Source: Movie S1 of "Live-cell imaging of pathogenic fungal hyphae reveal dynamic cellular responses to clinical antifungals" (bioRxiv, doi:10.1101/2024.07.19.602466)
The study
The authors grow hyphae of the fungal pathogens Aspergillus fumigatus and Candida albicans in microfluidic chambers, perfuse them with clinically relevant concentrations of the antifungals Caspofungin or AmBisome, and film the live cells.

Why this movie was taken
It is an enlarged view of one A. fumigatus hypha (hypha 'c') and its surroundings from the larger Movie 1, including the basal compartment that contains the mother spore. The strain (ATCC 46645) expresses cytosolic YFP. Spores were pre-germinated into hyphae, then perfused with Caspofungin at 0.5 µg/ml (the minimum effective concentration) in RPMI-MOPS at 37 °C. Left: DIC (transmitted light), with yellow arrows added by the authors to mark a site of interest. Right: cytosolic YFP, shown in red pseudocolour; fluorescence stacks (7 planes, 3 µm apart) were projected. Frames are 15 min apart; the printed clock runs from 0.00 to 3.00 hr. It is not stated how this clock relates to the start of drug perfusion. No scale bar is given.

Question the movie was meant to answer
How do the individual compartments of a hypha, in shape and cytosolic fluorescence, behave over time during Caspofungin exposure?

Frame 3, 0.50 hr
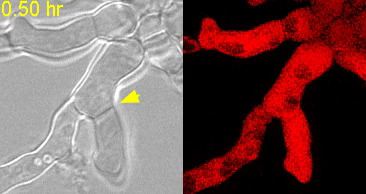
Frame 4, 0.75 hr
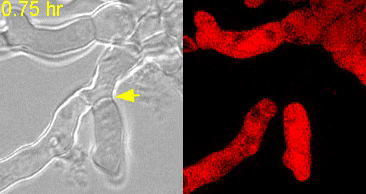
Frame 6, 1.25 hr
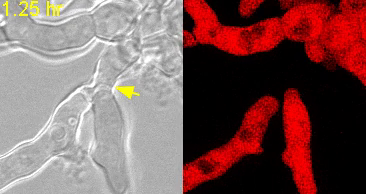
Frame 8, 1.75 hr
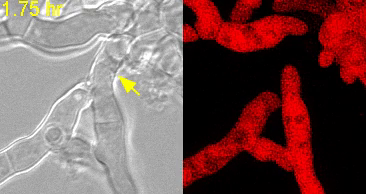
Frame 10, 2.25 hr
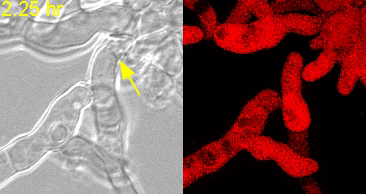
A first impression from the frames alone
Both complete lyses in the branch system follow a new bordering septum by one frame. Seen: a cross-wall appears at the branch neck at 0.50 hr and the compartment behind it is empty at 0.75 hr. A second cross-wall splits the branch at 1.75 hr and the distal half has lysed by 2.00 hr. The usual reading is that septa limit damage. The repeated order also allows two other readings: stressed compartments septate just before failing, or septation raises the risk, because building the septum diverts wall material or isolates a piece with fewer reserves. Established: echinocandins increase septation in this species, so frequent septa could produce this order by chance. Two cases only.

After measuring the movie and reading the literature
New cross-walls sometimes shortly precede fungal compartment bursting
In one drug-treated mould colony, 2 of 5 burst compartments emptied within 15 minutes of a new cross-wall appearing beside them, but 3 of 5 bordered older walls and about 7 of 9 new walls were not followed at once by bursting, so no link between wall-building and bursting is shown.

What cannot be tested comes first: whether lysis hazard depends on septum age needs many hyphae, a septum marker and faster imaging. None of the opened movies supplies an independent repeat.

Aspergillus hyphae are divided by cross-walls (septa). Caspofungin weakens the outer wall, compartments burst, and septa confine the damage. The first reader noticed that both lyses in one branch system came one frame after a new septum and asked whether septation might herald or promote bursting.

The order is real, 2 of 2 in that branch system. A vacuole spans the neck at 0.25 hr, a sharp line is there at 0.50 hr, and the spore compartment behind it drops from 203 to 1 grey levels by 0.75 hr while the branch side stays bright. In the branch, a line appears at 1.75 hr and the distal half falls from 203 to 74 by 2.00 hr and 26 by 2.75 hr; the proximal half survives. The second lysis is initially partial, and focus banding makes the second septum's birth uncertain.

Widening the view weakens the pattern. The clip is Movie 1 frames 18-30. The branch-node compartment of hypha c empties at 07:15, about six frames after its side-branch septum was visible, and the basal compartment with its side branch dims at 07:30, three frames after its new septum. The upper hypha's basal compartment empties five frames after its visible septum, though one border is hidden. So 2 of 5 lyses fit, and about 7 of 9 new septa had no immediate lysis beside them. My by-eye tally gives an odds ratio of 3.0 (p = 0.25, approximate CI 0.6-17). It falls to 1.3-1.5 with a two- or three-frame window and to 1.2 if the uncertain septum is old. It rises to 4.3-6.5 (p = 0.10-0.06) under the choices most favourable to the finding. Coupling is neither shown nor excluded.

I favour chance overlap of two frequent drug responses (about 65%). A shared stress trigger is the best rival, since echinocandins induce septation through cell-wall-integrity signalling. Direct harm is less likely: both new walls held, and the fission-yeast precedent involves daughter separation. All causes are untested here.

The source reports the spore-compartment lysis, regrowth from the branch septum and hyperseptation, but in the passages and three figures I looked at not this order. The nearest opened work shows septa limiting echinocandin damage in this species. Only the time order in two compartments is left as new.

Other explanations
1. Common cause (about 20%): wall stress or an unseen early injury triggers both septation and lysis. FOR: echinocandin stress induces septation through cell-wall-integrity to SIN signalling; a large vacuole appears at the neck one frame before the first septum; odds ratios above 1. AGAINST: about 7 of 9 new septa had no lysis next; YFP did not fall before lysis (177 to 203; 179 to 203). No injury marker, so untested.
2. Septation raises the risk on one side (about 8%): the new wall diverts synthesis, or a small isolated piece is fragile. FOR: odds ratios above 1; fission yeast under echinocandins dies at the onset of cell separation after septation. AGAINST: that death comes with septum degradation for daughter separation, which the same paper contrasts with filamentous fungi; both new septa held. Untested here.
3. Septum birth mistimed by focus (about 7%): the second wall may be older. FOR: banding in frames 7 and 9, line score does not separate frames 7 and 8. AGAINST: a clean line by eye only at frame 8; for case 1 the vacuole spans the future site at 0.25 hr.

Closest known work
Nearest: PMC8376064 (opened, passages): in A. fumigatus, septum-less SIN kinase mutants suffer extensive echinocandin damage while septa limit it in the parent. Same barrier role; endpoint staining. What is left as new is only the time order of septum and lysis in two compartments.
PMC12884456 (opened, passages; published version of the source): same movie and events; no septum-to-lysis timing in the passages found.
PMC11774030 (opened, passages): micafungin induces protective hyperseptation through MpkA/SepH; endpoint septum density.
PMC10964416 (opened, passages): caspofungin hyperseptation; not timed against lysis.
PMC8809332 (opened, passages): A. nidulans septa needed to survive wall stress; survival assay.
PMC11069582 (opened, passages): time-lapse caspofungin tip lysis and protective growth programme; no septum age.
PMC8706178 (opened, passages): fission yeast die at cell separation after septation under echinocandins; closest to the risk reading, different mechanism.
PMC5610538: could not be opened, so earlier live imaging there is unchecked.

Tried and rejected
The automatic line-contrast score worked for the neck septum but failed for the mid-branch septum and most others, because of focus and drift, so septa other than the neck one are dated by eye. First spot ROIs for the spore compartment were contaminated by ingrowth and replaced by boxes. Movies S2 and S3 as repeats: septa cannot be timed. The 3.75 hr lysis of hypha c is partial and before the clip; its basal septum is faintly seen one or two frames earlier. It was left out of the main count, but including it as favourable raises the odds ratio to 4.3. Sensitivity to window, hidden-border case and uncertain septum is in a check.

